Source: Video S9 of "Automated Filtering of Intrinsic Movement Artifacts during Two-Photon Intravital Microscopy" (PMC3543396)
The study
The authors wrote an ImageJ macro, Intravital_Microscopy_Toolbox, to process two-photon movies of living, anaesthetised mice, in which breathing, heartbeat and muscle or vascular tone move the tissue. They try it on brain, spinal cord, sciatic nerve and gut.

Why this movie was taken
It tests one macro option, a Kalman filter, which calculates each image using previous frames as templates. The lumbar spinal cord of a Thy1-eCFP x CX3CR1-eGFP mouse is filmed through a chronically implanted window chamber. Blue: eCFP, which labels axons (Thy1). Green: eGFP, which labels microglia (CX3CR1). Red: Texas Red-dextran, injected into the blood to label vessels. Left panel: original video; right panel: the same video after Kalman filtering. Whether artifact frames were also removed from the right panel is not stated. Scale bar 30 µm. The printed clock, under the left panel, runs from 0:00.000 to 16:21.180 (read as minutes:seconds).

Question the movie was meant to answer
How does the filtered video compare with the original in noise, image movement and visible detail of the cells, including any objects that move?

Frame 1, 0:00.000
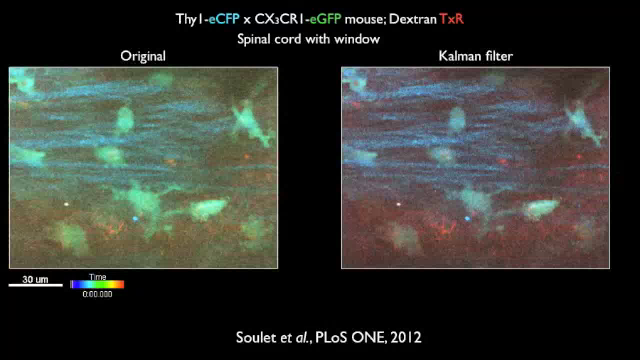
This is living lumbar spinal cord beneath a chronic window, where Thy1-eCFP axons run together in parallel, as expected of a white-matter tract carrying signals along the cord. Among them sit CX3CR1-eGFP cells, mostly microglia, the resident immune cells. In healthy cord, microglia hold small bodies still while fine branches continually extend and retract to survey the tissue. Blood supplies the tissue through vessels that Texas Red-dextran should outline from inside.

Here the CX3CR1 cells look far from finely branched: several are rounded or oval, roughly 10–15 µm across, and a larger one below the axon bundles spreads a few thick, blunt processes, one reaching toward its neighbour. This suggests reactive microglia, or macrophages, which also express CX3CR1, perhaps responding to the implant; noise and blur could also hide thin branches. Dextran marks no clear vessel, only a diffuse haze and small patches, including a branched one among the cells, which might be leaked or engulfed tracer.

Breathing and heartbeat shift this tissue, so the test is whether Kalman filtering, which draws on earlier frames, steadies the cells without blurring real motion. Both panels show the same cells and axons in the same places; one frame cannot yet show who moves.

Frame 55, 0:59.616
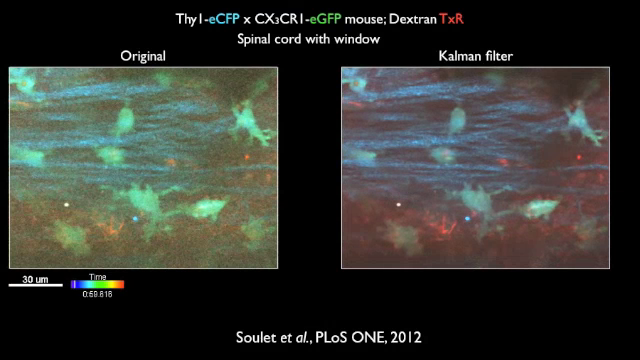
Over this first minute the CX3CR1 cells keep their bodies in place but already reshape their edges. The broad tip of the stellate cell splits into separate fingers by about 0:50, and a small new bud appears on the arm behind it. The oval cell beside the large one starts a bud on its lower side, 5–6 µm across in outline, and the large cell carries two short prongs facing the axons. The axons shift by less than 0.2 µm meanwhile, so tissue movement cannot explain this. Microglial processes in living mouse spinal cord move about 2 µm per minute on average (PMC3060882), so buds of this size within a minute are plausible, probably driven by actin.

As the Kalman filter gathers history, random noise fades, about half of this minute's gain coming in the first 15 seconds, and the stable axons and cells stand out. The large cell keeps its thick process toward its neighbour. No fine arbor emerges, so noise is now a weaker explanation for the stubby shapes, though the filter could also smooth away fast, thin branches.

The branched dextran patch resolves into short strands that keep their place, which fits trapped or engulfed tracer better than flowing blood, though a slow or stalled small vessel remains possible.

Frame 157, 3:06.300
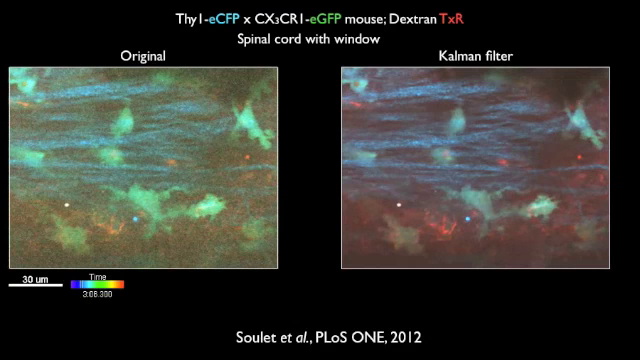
The CX3CR1 cells keep remodelling their edges while their bodies stay anchored among the steady Thy1 axons. The oval cell beside the large one loses its tapered end and becomes knobbly; its lower projection stands out until about 2:30, then is mostly drawn in by 3:06. The stellate cell across the axon bundles lets its side branch fade and merges its finger-like tips into knobs, giving a more elongated outline. The large cell draws in the two prongs that faced the axons, the last as a blunt knob by about 2:50. Its arm pointing away from its neighbour becomes more distinct, by extending or by moving into focus.

Because each cell changes differently against fixed axons, tissue shift is a poor explanation. Actin-driven protrusion and retraction is the probable mechanism, so these stubby cells are not inert; whether they are surveying or responding to the implant stays open.

The Kalman panel keeps these minutes-long changes while removing noise, but shows them roughly 10 seconds late, as expected of a filter that leans on earlier frames. The dextran strands remain in place, again suggesting trapped or engulfed tracer.

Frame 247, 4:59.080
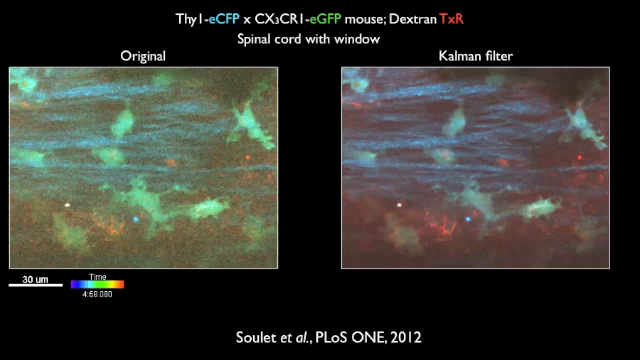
The CX3CR1 cells are now extending as well as reshaping, with their bodies still anchored. The large cell pushes a knobbly lobe about 5 µm up toward the axon bundles, mostly in the last minute, and the lobe ends partly curled around a darker gap. Its slender arm above the neighbouring cell lengthens and gains an irregular tip. At about 5 µm per minute the lobe outpaces the average of roughly 2 µm per minute measured for microglial processes in living mouse spinal cord (PMC3060882), but it still fits actin-driven protrusion. The curled lobe could be a ruffle or early cup sampling its surroundings, but no cargo is visible to show engulfment.

The stellate cell pushes out a blunt side branch again, so its earlier smoothing was a reversible swing. The neighbouring oval cell meanwhile draws in its upper bump and becomes more elongated. These cells show no shared direction, which favours local probing over pursuit of one strong cue.

The axons and dextran strands stay put, so drift cannot explain this remodelling. Kalman filtering preserves the new lobe and branch. They look fainter than in the original mainly because all CX3CR1 cells, fixed bodies included, are displayed dimmer there.

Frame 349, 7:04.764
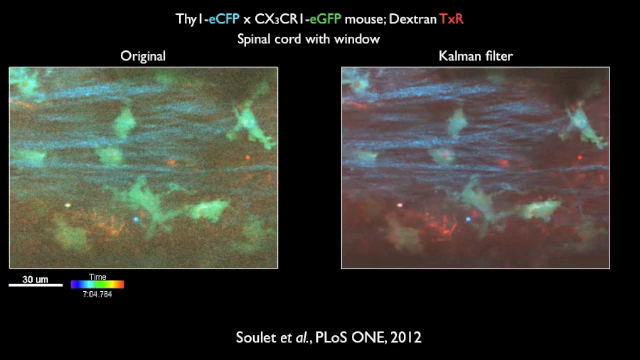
The CX3CR1 cells keep reshaping from fixed positions, and their protrusions now look short-lived. The stellate cell swells its side branch into a rounded bulb with a dimmer centre by about 6:00–6:20, then flattens it into a narrower stub by 7:05. The large cell runs through two gaps. The first, inside its lobe, closes by about 5:20, and the lobe then straightens and leans toward the neighbour's side. From about 6:05 it hooks over a second, larger gap at its base, which is surrounded by about 6:40 and shrinks to a small remnant by 7:05, leaving a broader, blunt process. Repeated folding and closing fits ruffling. Microglia in spinal cord slices also make claw-like phagocytic cups that come and go within minutes (PMC7250868), so closure around unlabelled material cannot be excluded.

The slender arm near the neighbouring cell persists but bends at its tip, while that neighbour broadens at one end. Even the compact cell between axon bundles becomes more angular. Cycles of actin assembly and retraction probably underlie this, letting anchored cells probe nearby tissue without migrating.

The axons and dextran strands remain steady. Kalman filtering retains these slow shape changes.

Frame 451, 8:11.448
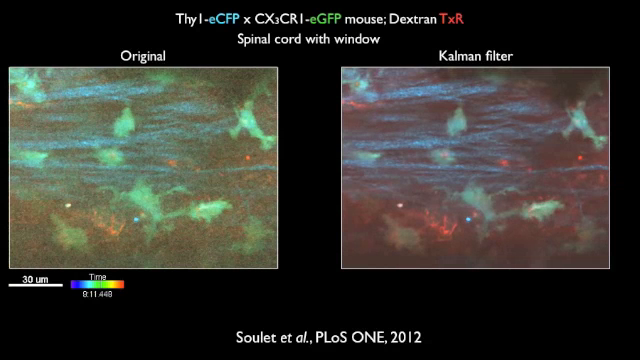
The CX3CR1 cells keep swapping protrusions over about two minutes (the blurred clock best fits 9:11), and gains offset losses. The large cell's lobe facing the axons, once hooked, shortens by roughly 3 µm over about a minute and a half and merges with a second bump into a broader, serrated margin. A thinner projection beside it, pointing away from the neighbouring cell, becomes clearer, by extension or by moving into focus. The lobe's withdrawal fits a transient ruffle, though it does not exclude uptake of something unlabelled.

The stellate cell also curls a protrusion: its side branch narrows and bends into a hook around a dimmer centre from about 7:45 to 8:30, then pulls back into a short, blunt stub by 9:11. Its opposite process ends in a thicker knob. Hooked tips therefore form on more than one cell. The large cell's neighbour tapers at its formerly broad end. Such local turnover probably reflects actin assembly in some places and contraction in others, and it still shows no common target.

The axons and main dextran strands stay put, as do the cell bodies. Kalman filtering keeps the lobe's loss and the stellate cell's changing branch.

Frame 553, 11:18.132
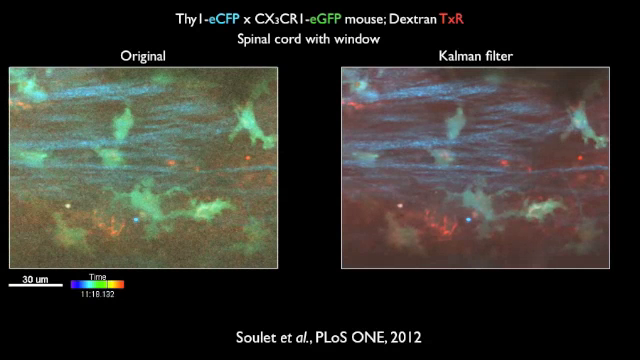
The CX3CR1 cells repeat their local probing, and the large cell now rebuilds a lobe at a site it had just withdrawn from. Over about two minutes (again reading the earlier clock as 9:11), its serrated margin facing the axons splits into separate fingers by about 10:12. One then curls and swells into a rounded knob by 11:18. A second protrusion there fits a recurrent ruffling edge, though repeated uptake of unlabelled material remains possible.

The slender arm above the neighbour becomes more continuous with the large cell's body and arches over at its tip. That neighbour bulges downward until about 10:30, draws the bulge in, and by 11:18 raises a small knob below the arm's tip. The stellate cell draws its stub out into a slender side branch. The compact cell between axon bundles passes through a ragged outline near 10:18, then narrows and lengthens, so even this simpler cell is contractile or protrusive. Actin turnover probably drives these changes.

Cell bodies, axons and dextran strands hold position, while a small dextran spot beside one axon brightens, by tracer gathering there or by slow focal drift. Kalman filtering retains the knob, the fingers and the narrowing.

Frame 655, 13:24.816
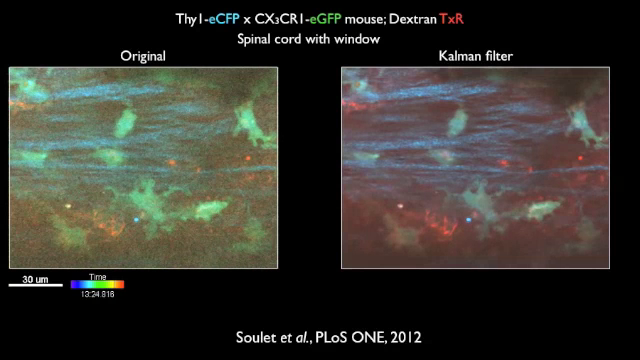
The large CX3CR1 cell forms a loop-like ruffle at the same site again. By about 11:45 its knob facing the axons surrounds a dark gap, the loop stretches taller by 12:20–12:50, and the gap stays surrounded for over a minute and a half. By 13:25 the loop has shortened and thinned, with the gap still present beneath an arched finger. Recurrence at one spot suggests a persistent hotspot of actin assembly, probably ruffling, fluid uptake or cup formation, though no labelled cargo is visible inside the loop.

The neighbour's upward knob and the large cell's slender arm come within about 2 µm of each other around 12:00. The knob then withdraws by about 13:00, while the arm keeps its reach and only thickens near its bend. This may be chance or a brief mutual probe; microglia in healthy tissue are reported to repel neighbours they meet (PMC3060882), but no clear contact is resolved here. The neighbour becomes a smoother, more compact oval, and both cells between the axon bundles also lose side bumps. The stellate cell's side branch shortens slightly. A common signal remains a guess.

Cell bodies, axons and dextran strands stay fixed. Kalman filtering keeps the loop and the smoothing.

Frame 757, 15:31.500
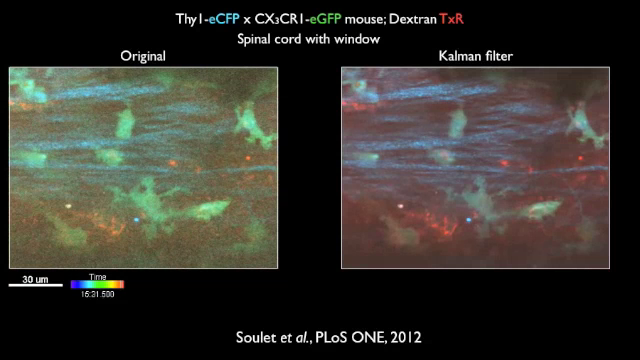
The large CX3CR1 cell opens one loop and builds the next at its established protrusion site. The arched lobe facing the axons opens on one side by about 13:35 and shortens over the next 40 seconds into a small hooked finger, without disappearing. From about 14:20 the finger lengthens by roughly 3 µm, reaching its full height near 15:10, while its base and a low margin frame a new dark gap, which is almost surrounded by 15:31. This repeat strengthens the case for a hotspot of actin-driven ruffling or cup formation, perhaps taking up fluid, although no labelled cargo enters.

The stellate cell swells the tip of one process facing the axons near 14:25, then thins it into a slender process, and curls a small new hook beneath its opposite arm. The compact cell between axon bundles tapers toward its lower end until about 14:48, then becomes blunter and more angular. The slender arm above the neighbour persists.

Cell bodies, axons and dextran strands remain anchored. Kalman filtering preserves the shortened finger, its regrowth and the new gap.

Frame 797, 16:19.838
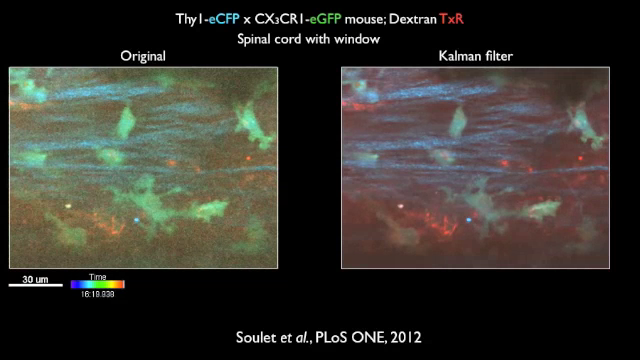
The large CX3CR1 cell completes another loop at its protrusion hotspot. Its finger joins the cell margin by about 15:40, enclosing a dark gap, which flattens and shrinks by roughly a fifth by 16:20 as the lobe spreads into a broad fan. Fold and closure fit a ruffle sealing on itself, as in macropinocytosis, or a phagocytic cup, but the gap is still open inside and no dextran or other labelled material enters, so uptake remains a guess.

The compact cell between axon bundles narrows from a blunt block into a pointed spindle, while the large cell's neighbour trades its tapered far end for a blunter, toothed edge. Actin remodelling with local contraction probably drives both, still without shared direction.

Across 16 minutes these cells reshape repeatedly without migrating, past nearly fixed axons and dextran strands. That supports amoeboid-looking, probably reactive microglia or macrophages, though the window's role is untested. Kalman filtering clearly lowers noise and keeps minute-scale remodelling, showing it about 10 seconds late and with every CX3CR1 cell dimmer. With so little tissue shift here, its steadying effect is hard to judge.

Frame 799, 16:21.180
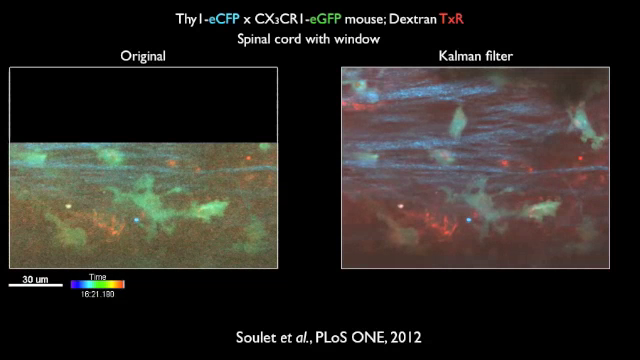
The CX3CR1 cells do not visibly change in this last 1.3 seconds, as expected when their remodelling takes tens of seconds to minutes. The large cell keeps its lobe and small gap facing the axons, its slender arm and its link to the neighbour, and the dextran strands hold still.

The loss of the stellate cell, the spindle-shaped cell and the upper Thy1 axons from the original is not biological: that strip is blank with a straight edge, probably because the scan stopped mid-frame. The Kalman panel still shows them with no measurable dimming. A filter that runs about 10 seconds behind would be expected to dim by roughly a tenth on taking in one blank strip, so the incomplete frame was more likely replaced or left out than filtered away.

The filtered cells in that strip therefore come from earlier frames. More generally, the filter suits anchored cells that reshape slowly, but a fast process or passing blood cell could be blurred or missed. No such fast mover was seen here, so that limit remains untested.

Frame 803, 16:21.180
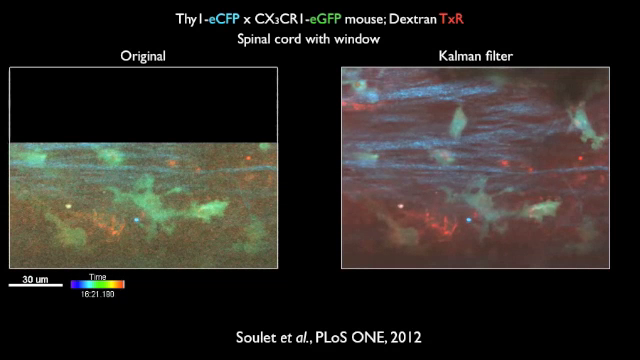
The CX3CR1 cells, Thy1 axons and dextran strands show no change here, and none is expected: the clock stays at 16:21.180, so the movie is holding its last frame and no biological time has passed. The large cell's lobe and gap, its slender arm and the spindle-shaped cell between axon bundles keep the same outlines, so this stillness does not mean the cells have stopped remodelling.

The evidence therefore ends with cells still cycling through protrusion and retraction from fixed bodies. Whether the large cell's last loop would have sealed, reopened or taken up fluid cannot be told. The cells missing from the original's blank strip remain in the Kalman panel, as before, so their final shapes there should not be read as an independent measurement at this moment.

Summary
In this spinal cord, parallel Thy1 axons form a stable tract among CX3CR1 cells, mostly microglia or macrophages. Stout, sparsely branched shapes suggest reactive cells. Spinal windows can provoke this (conventional intervertebral windows often did, PMC9005710), but neither identity nor the implant's role was tested here. Cell bodies stay anchored while their margins change over tens of seconds to minutes.

Remodelling is evident within the first minute. By 4:59 the large cell raises a curled lobe about 5 µm toward the axons; it hooks over a second gap near 6:30 and shrinks by about 9:11. It rebuilds a knob by 11:18, a loop lasting from about 11:45 to 13:25, and, after shortening to a small hook, another loop that closes near 15:40. Around 12:00 its slender arm and a knob from its neighbour come within about 2 µm before the knob withdraws. Meanwhile the stellate cell swells, hooks and thins its side branch, and the compact cell between axon bundles ends spindle-shaped. Actin assembly and contraction probably drive these changes, which show no shared direction.

Dextran marks persistent strands and patches rather than clear flowing vessels, and some become more prominent. No cell migration or clear engulfment was seen.

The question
The movie answers partly. Noise is clearly lower after Kalman filtering, falling through the first few minutes to about a quarter of the original's in the background. Slow remodelling survives, about 10 seconds late. Fingers and arms look fainter mainly because all CX3CR1 cells are displayed dimmer; thin detail beside the large cell loses at most about a tenth more.

Movement reduction is not shown convincingly. The original is already steady, with frame-to-frame jitter of about 0.02 µm, and both panels drift alike, by about 1 µm between 0:00 and 15:31. Fast objects are untested because none appeared. At 16:21 the filtered panel shows, undimmed, cells missing from the original's blank strip, so that frame was probably replaced or left out rather than corrected by filtering.

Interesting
The large cell repeatedly builds curled lobes at one site (4:59, 6:30, 11:45, 15:40). This may be a ruffling hotspot that samples fluid or axon surfaces, or a site of phagocytic cups, which microglia form and withdraw within minutes in spinal cord slices (PMC7250868). I am confident of recurrence, but not of uptake. Faster z-stacks with an actin reporter and a fluid tracer placed in the tissue would test it.

Dextran becomes more prominent in a streak near the cell at the tract's edge and in a spot beside an axon that brightens mostly between 7:05 and 11:18; the strands below the axons gain less. Tracer may be leaking or accumulating in cells. I am only moderately sure, because a Thy1-labelled ovoid at the tract's edge also brightens while the CX3CR1 cells dim, which could mean slow focal drift. Z-stacks, repeated imaging after injection and a vessel-wall label would separate these.

One compact CX3CR1 cell between axon bundles, and the cell at the tract's edge, each contain a persistent central patch of Texas Red-channel signal. It could be engulfed dextran, autofluorescent lysosomes or signal from another depth. My confidence in uptake is low. Imaging before injection, spectral separation and lysosome staining would distinguish them.

